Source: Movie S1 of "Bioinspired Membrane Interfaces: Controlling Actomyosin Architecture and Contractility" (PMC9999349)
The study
The authors build a minimal actin cortex from purified parts, with no cells. Pre-polymerized actin filaments are attached to a flat supported lipid bilayer on glass through the linker protein ezrin (active mutant T567D), which binds the lipid PtdIns[4,5]P2. They vary the lipid composition and add myosin II motors.

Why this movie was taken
It shows one network, on a bilayer of POPC and PtdIns[4,5]P2 without the charged lipid POPS (probably 3 mol % PtdIns[4,5]P2, as in the matching figure; not stated for the movie), around the addition of bipolar filaments of rabbit skeletal muscle myosin II (0.4 µM) with 0.1 mM ATP and an ATP-regeneration system. Dual-colour TIRF microscopy, single merged view: F-actin (ATTO 594) magenta, myosin II (DyLight 488) green. The printed clock runs from -15 s to 981 s; in the matching figure, zero is set at initial myosin binding. Scale bar 20 µm. The bright disc is the imaged field.

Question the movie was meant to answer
What happens to the actin signal, the myosin signal and the network's arrangement over time after myosin II is added?

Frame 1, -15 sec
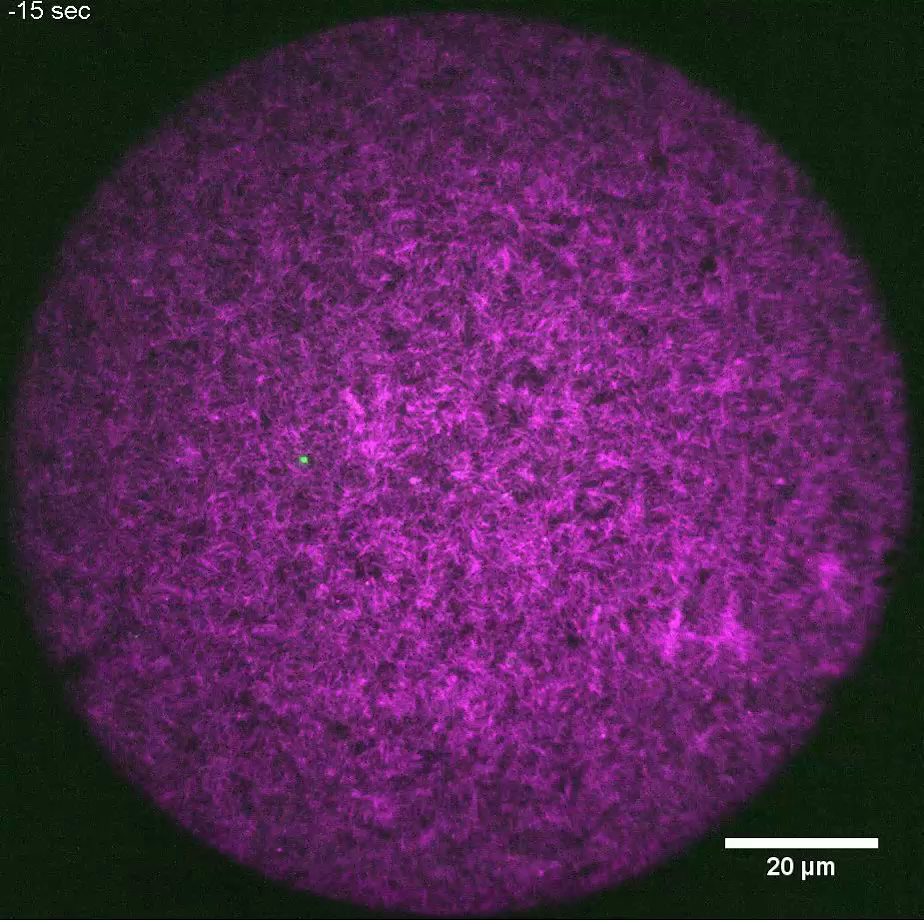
This is a cell cortex reduced to a few purified parts: actin filaments lie on a fluid lipid bilayer, held by ezrin, whose T567D mutation mimics phosphorylation and keeps its actin-binding site exposed, while its other end grips PtdIns[4,5]P2. Because the lipids can diffuse, each linker is probably a sliding, frictional anchor rather than a fixed one, and the number of linkers should set how tightly the network is held. Bipolar myosin II filaments carry motor heads at both ends, so they can bridge neighbouring actin filaments and, fuelled by ATP, walk toward their barbed ends and slide them. In a disordered network that sliding both pulls and pushes; net contraction generally needs filaments to buckle or break, or uneven connections. The experiment asks whether this attachment lets motors reorganise the network.

At -15 s the network is still passive. F-actin covers the whole membrane as a dense mesh of short, fine strands pointing in all directions, with gaps of only a micrometre or two and a few denser patches where filaments probably overlap or bundle. No clusters or radial arrays suggest pulling. Myosin is essentially absent apart from one isolated spot, perhaps an early-arriving filament or aggregate, with no visible rearrangement of actin around it.

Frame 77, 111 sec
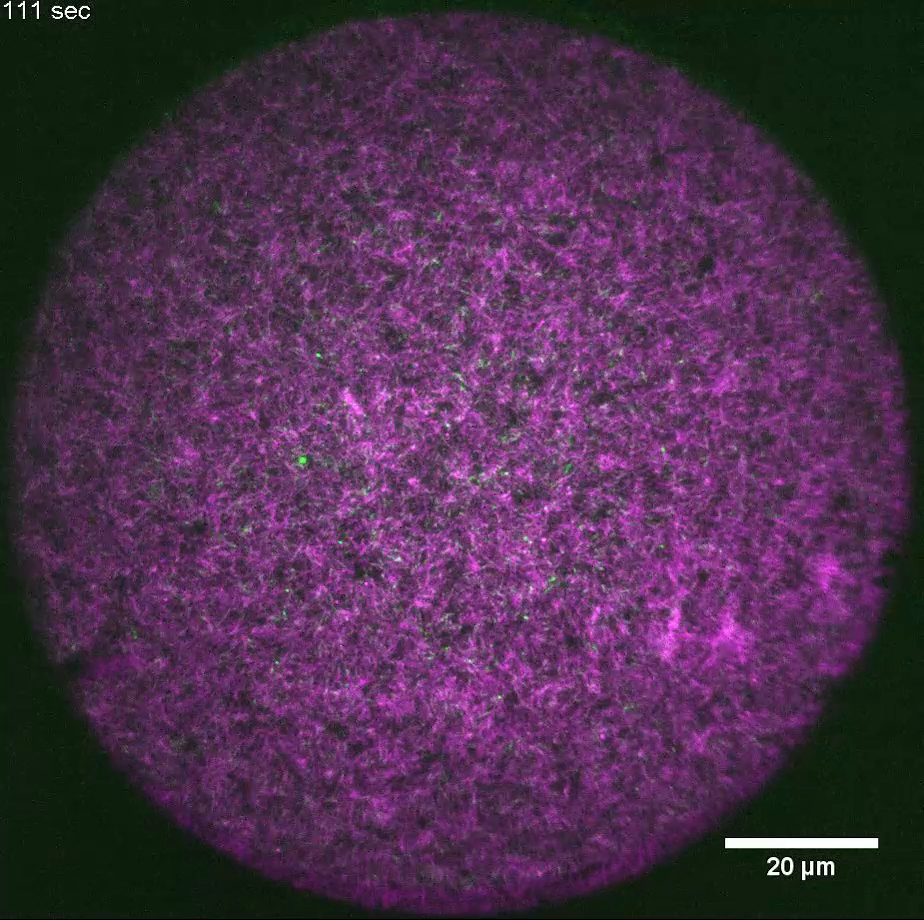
Myosin II lands on the network in a fast burst, partly leaves again, and so far produces no visible contraction. Myosin signal starts to climb about 10 s before the clock's zero, resolves into short streaks lying along actin and peaks at about 9-13 s. It then falls by roughly a third by 65-80 s and has only begun to recover by 111 s. Bipolar filaments probably bind quickly from a locally concentrated bolus, and then many detach as it mixes away and ATP releases their heads. In another membrane-bound network at 0.1 mM ATP, muscle myosin filaments stayed on actin for only about 1 s or about 13 s (PMC7175421), so net loss within a minute is plausible.

Actin hardly dims while myosin arrives (about 2% near the centre by 13 s), then fades by roughly 13% by 111 s, which probably includes photobleaching. The mesh looks somewhat crisper, with micrometre-sized gaps, but its strands and dense patches keep their positions, although a diffuse patch near the centre thins. No asters or cleared areas form, so pulling has not added up across the network; membrane attachment may resist it, or binding may be too brief to build force. The original isolated spot has not moved, which favours a stuck aggregate.

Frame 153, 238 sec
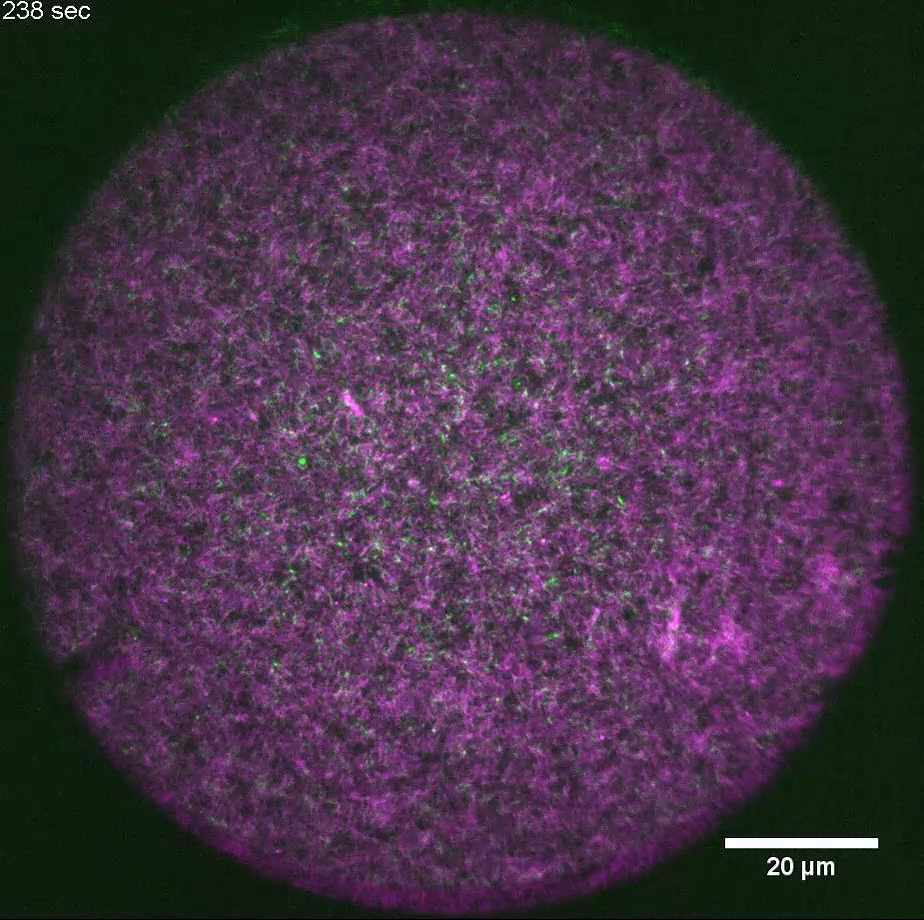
Myosin II is accumulating again, recovering steadily from the loss that followed its first burst. The rise is gradual and runs through the whole interval, adding roughly a quarter to the central signal by 238 s, and more specks and short streaks decorate the network. More bipolar filaments are probably landing, or bound ones are growing by adding myosin from solution. Several motor-rich spots keep their positions for tens of seconds, and none gathers its neighbours into a large cluster.

F-actin dims further as myosin rises. A simple focus shift would not readily explain these opposite trends. The dimming is several times faster at the centre (about 9% per minute) than near the rim (about 2%), as expected if photobleaching under centre-weighted illumination dominates, though filament loss could contribute. A few compact actin spots, about a micrometre across, stand out more clearly near the centre. At least one of them was already bright before myosin came and has not brightened, so the fading mesh probably unmasks it rather than motors condensing it. The larger dense patches and most gaps stay in place, so the motors' pulls probably balance locally or are resisted by ezrin anchorage, without network-wide contraction.

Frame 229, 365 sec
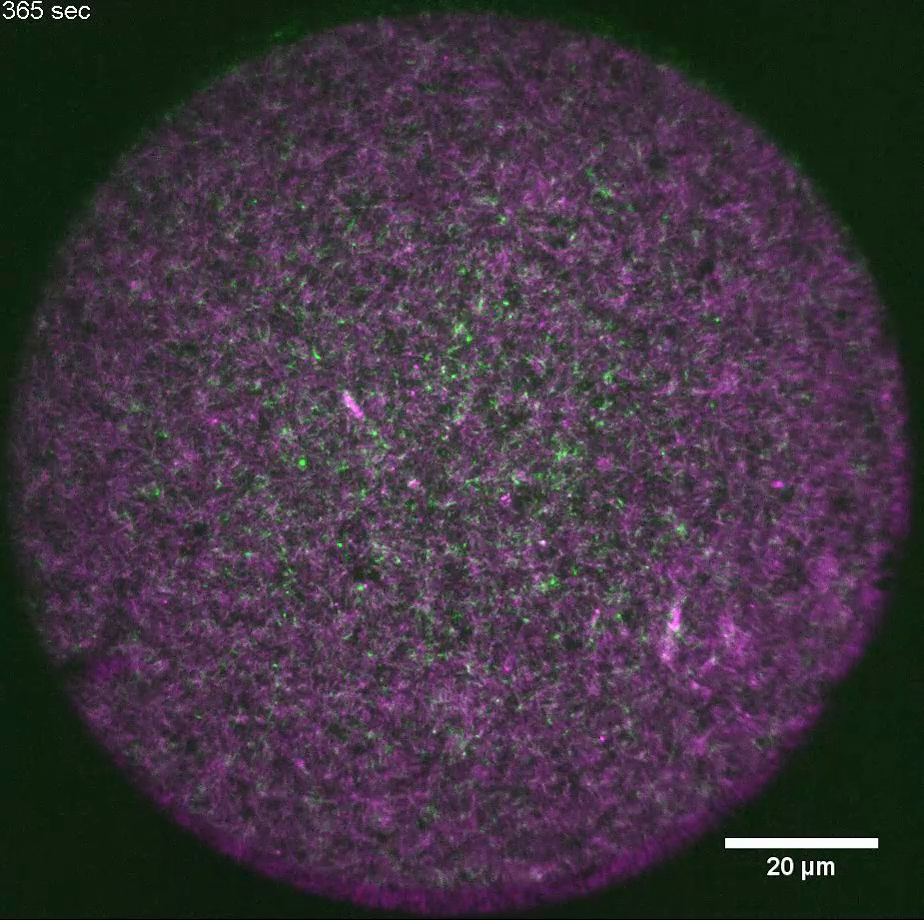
Myosin II finishes its second rise and levels off from about 325 s, while its distribution becomes uneven, starting to collect in loose groups rather than only as scattered specks. One group of short streaks near the centre strengthens from about 260 s and persists, and another appears above it around 323-343 s; each spans a few micrometres. Either motors are being drawn together as they pull on shared actin, or new myosin preferentially joins sites where filaments already sit; the specks cannot be tracked well enough to decide. The network as a whole now holds about as much myosin as at its first peak.

F-actin keeps dimming, and the central mesh looks more open, while the compact actin spots persist. Sliding filaments into denser spots would thin the mesh between them, but those spots do not brighten, and the dimming is again about two to three times faster at the centre than near the rim, which points mainly to bleaching. The rod-like dense bundles have not moved, though the diffuse patch beside the lower one fades. Neighbouring parts of the mesh do not shift relative to one another, so any remodelling is slow and very local, with no coordinated inward flow so far.

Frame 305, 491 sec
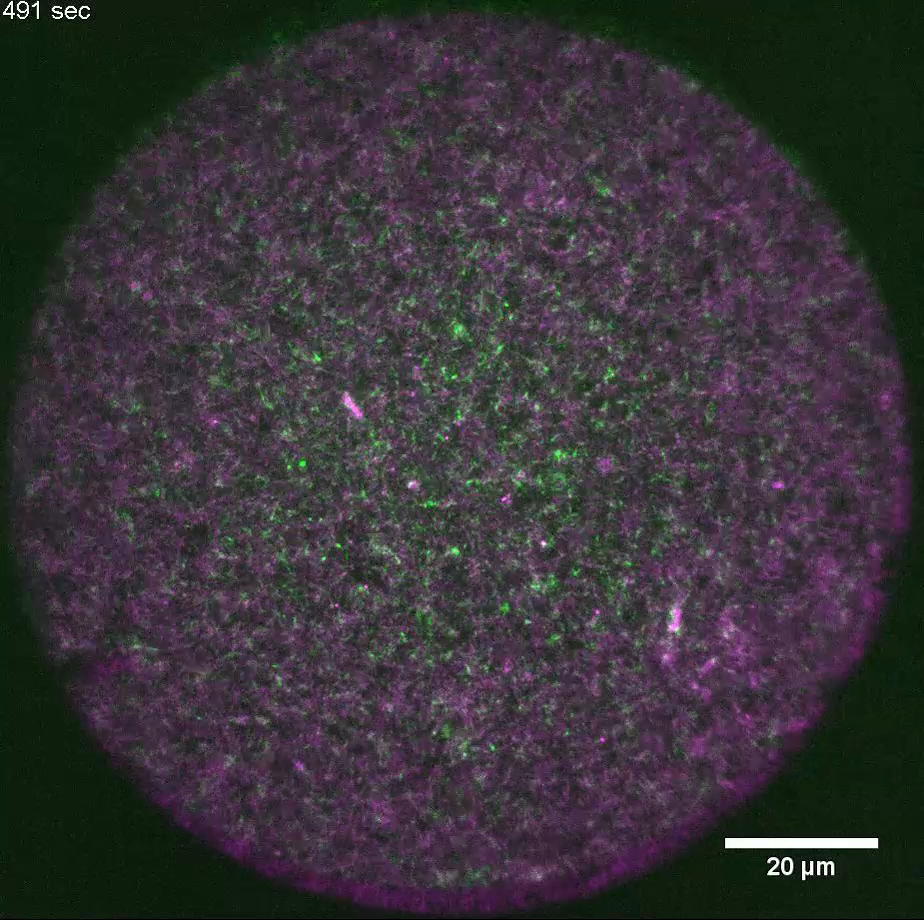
Myosin II has stopped loading onto the network overall, and the motors already present are becoming concentrated in persistent local foci without merging. Total myosin signal stays level from 365 to 491 s; motors look more prominent mainly because the actin around them fades. The two groups described earlier hold their positions throughout, with modest strengthening, while a row of short streaks to the left of the central one brightens from about 391-406 s and lasts. Because some foci strengthen while the total does not, myosin is probably being redistributed, by exchange through solution or short-range gathering hidden between frames. The compact actin structures, including the lower right rod, also keep gaining myosin, so dense actin probably retains motors best.

F-actin dims further, now clearly also toward the upper and left edges, and the central mesh looks more broken up, with wider dark gaps between motor-decorated strands. Local sliding, filament breakage and bleaching could all contribute; dimming beyond the centre means it cannot be explained by the central foci alone. The compact actin spots and rod-like bundles stay fixed, so motor forces still have not produced asters or long-range flow.

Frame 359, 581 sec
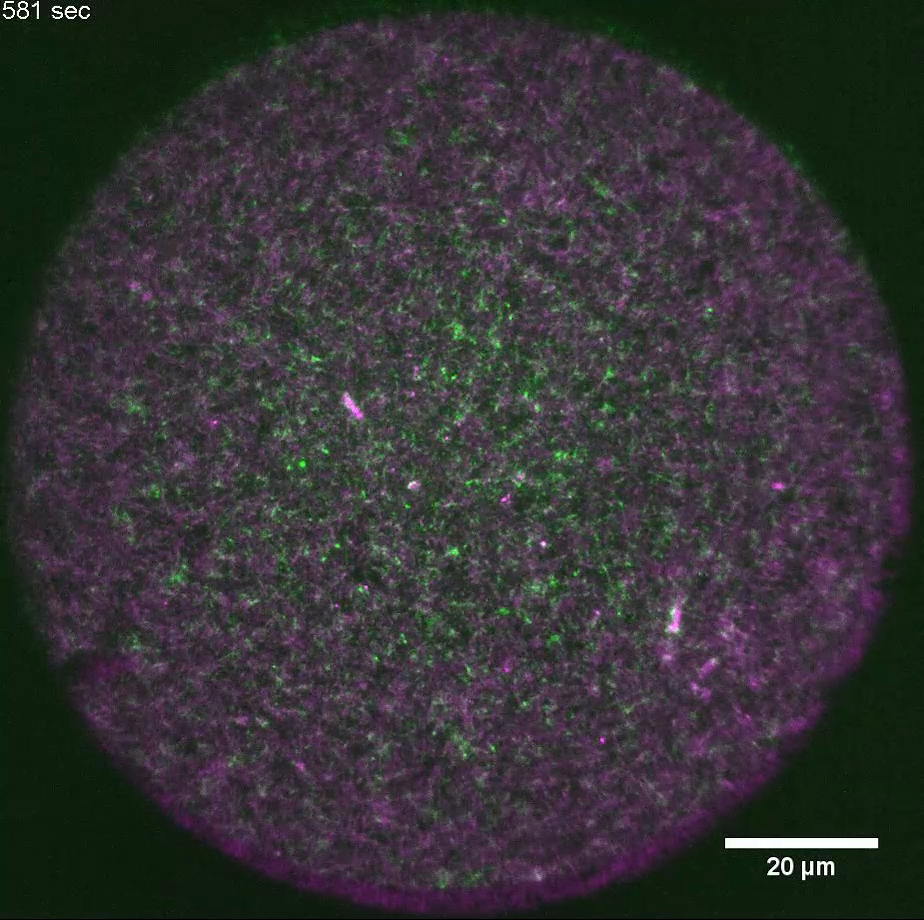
Myosin II stays constant in total amount, but individual foci turn over within it. The row of streaks beside the central group, bright until about 538 s, disappears within roughly ten seconds, and the upper group weakens a little by 581 s. Meanwhile small streaks and loose groups strengthen at a few places toward the left side, while the overall myosin level there and in the upper part of the field does not rise. The sudden loss of a whole row suggests that its motors let go together, for example when one actin strand holding them detached or broke, although bipolar filaments detaching and rebinding elsewhere could also explain it.

F-actin dims only slightly more, and the mesh stays fine and disordered across the field. The two rod-like bundles and the compact actin spots keep their positions, so they are probably stiff or firmly attached. Motors bound across the network still produce no collective flow or asters, so the limit is probably poor force transmission through the network, its membrane anchorage or brief motor attachment, rather than motors failing to bind.

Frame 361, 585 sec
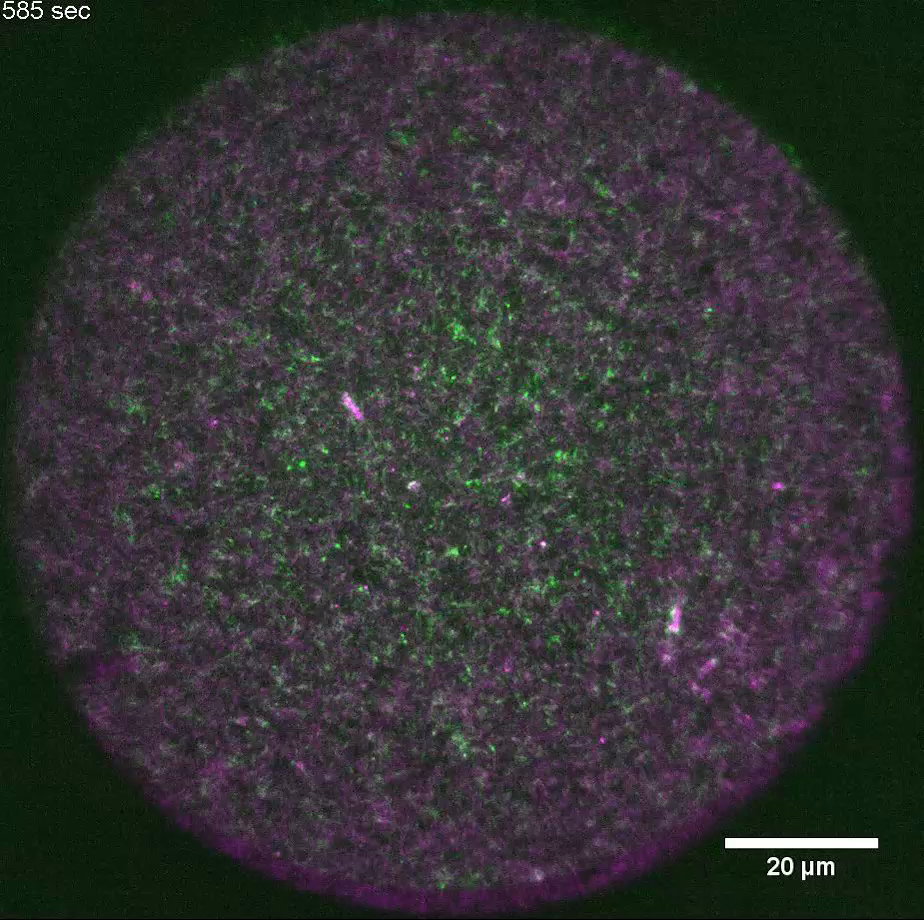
The actomyosin network holds its arrangement over these four seconds. The clearer myosin II groups, including those in the upper centre and toward the left, stay in place, as do the compact actin spots and both rod-like bundles. The slight change in fine texture and contrast in the last frame affects the whole field at once, so it is more likely image processing than motors rearranging actin.

The stillness is informative because in a similar membrane-bound network at 0.1 mM ATP most muscle myosin filaments stay on actin for only about 1 s, while the longer-bound ones, lasting about 13 s, move slowly and become immobilised (PMC7175421). The visible groups are therefore probably dominated by such slow filaments, held between differently oriented or anchored actin filaments where opposing pulls nearly cancel and the motors act partly as crosslinkers. Individual faint specks could still bind, detach or step unnoticed. Four seconds without change does not mean that the groups are permanent.

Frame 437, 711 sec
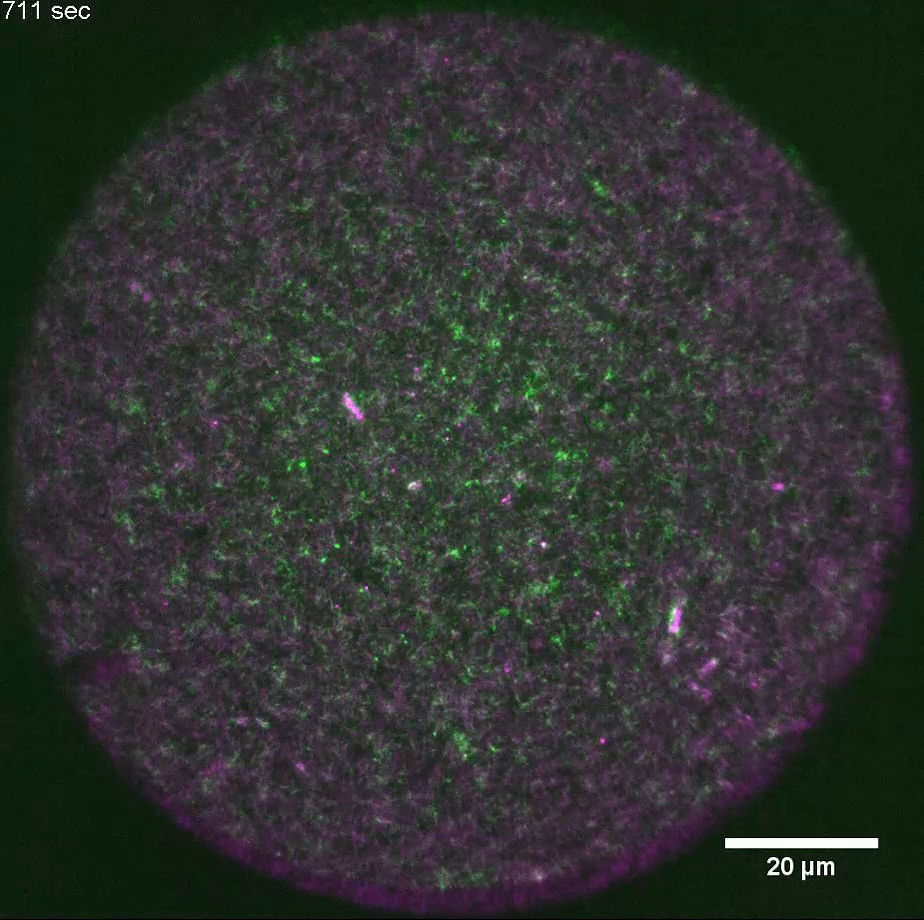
The network is in a near-steady state: the amount of bound myosin II does not change, while the thin actin mesh keeps fading. Several motor groups, including those right of centre, on the left and in the lower part of the field, hold their places for the full two minutes, so some foci are durable. The upper-centre group does loosen and weaken, and a small one near the top fades. Binding and loss of myosin are probably close to balanced, with the lasting groups held where actin filaments pull against each other.

F-actin dims gradually and broadly, and the haze around the lower right bundles thins, leaving these short rods and compact spots in sharper relief without moving. Bleaching at one common rate should dim mesh and bundles in proportion. The two brightest rods sit at the display ceiling and cannot be judged, but two fainter rods nearby hardly dim while the mesh around them loses about a tenth, so loosely held filaments may also be lost or broken, or dense bundles may bleach more slowly. Still no asters or inward flow appear.

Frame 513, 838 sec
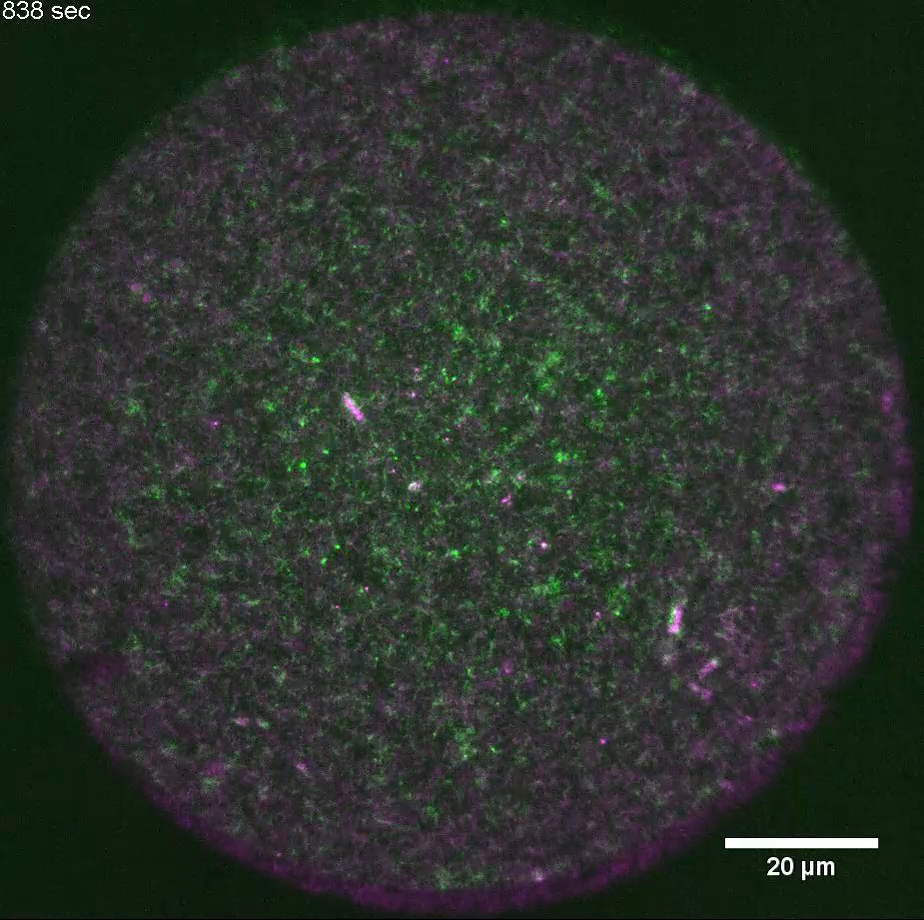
The network stays near steady state overall, but individual myosin II groups keep turning over within it. A loose group a few micrometres wide appears right of the upper centre by about 790 s and is still there at 838 s, while the elongated group near the upper right edge weakens, losing roughly a quarter of its contrast, without disappearing. A compact myosin spot below the centre appears abruptly at about 756 s and is gone by about 786 s, as expected if one small cluster or aggregate lands, stays about half a minute and detaches. The groups just right of centre and above the lower right bundle hold their places, so binding sites probably differ in how well the surrounding actin retains motors. The new group has no visible stream of specks feeding it, which favours local capture from solution or very short-range gathering over long-range transport.

F-actin dims only slightly, and the rod-like bundles and compact spots do not move. Motor exchange without actin displacement suggests that ATP still lets heads detach, while their forces remain too local or opposed to contract the network.

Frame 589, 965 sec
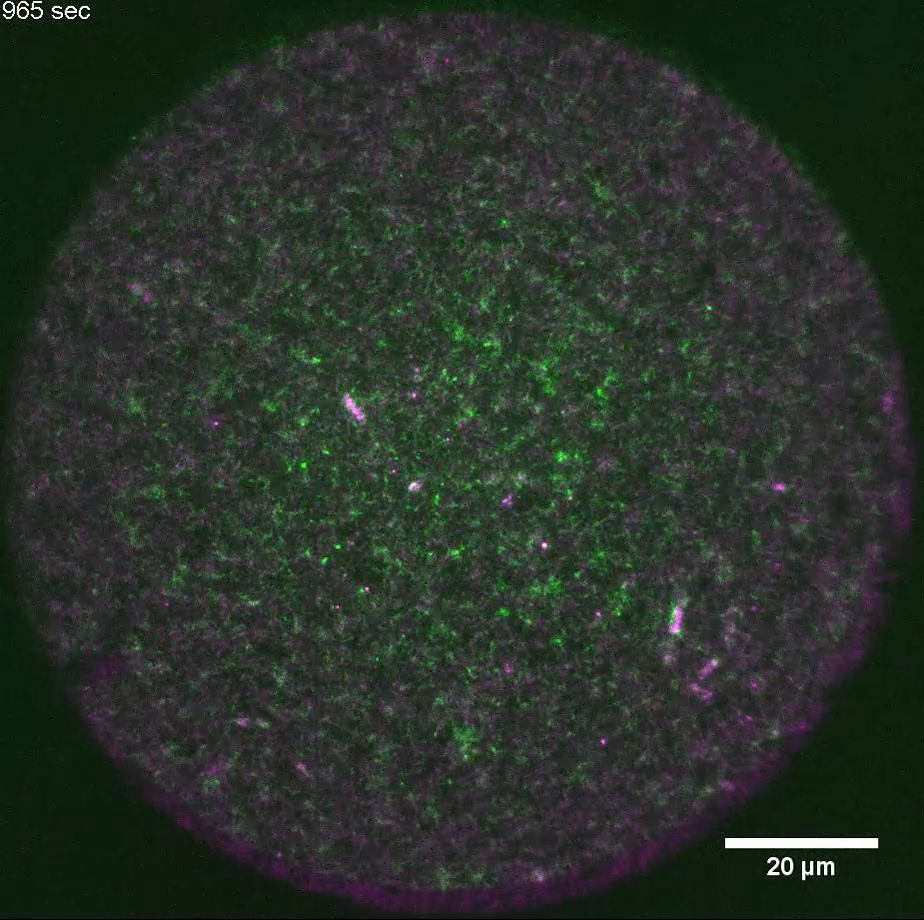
The network ends the recording almost as it was two minutes ago: myosin II stays bound in roughly constant amount, exchanging locally without reorganising actin. The group right of the upper centre loosens into separate specks and short streaks by 965 s, while those just right of centre and above the lower right bundle persist. Motor retention therefore varies from place to place, probably with the local density and orientation of actin.

F-actin fades only slightly, most visibly in the diffuse patch beside the lower right bundles, while the bundles and compact spots stay fixed. With ATP being regenerated, simple fuel exhaustion is unlikely, although gradual motor inactivation cannot be excluded. Over some 16 minutes, myosin has peaked, partly left, recovered by about 330 s and then held steady, and the mesh has dimmed and coarsened, but no asters or long-range flow have formed. Opposing pulls, weak connectivity, drag from ezrin anchorage or short-lived binding at 0.1 mM ATP could each explain this; in a biotin-anchored minimal cortex, myosin contracted actin at 1 µM regenerated ATP but not at 10 µM or above (PMC3545444). One movie cannot separate them.

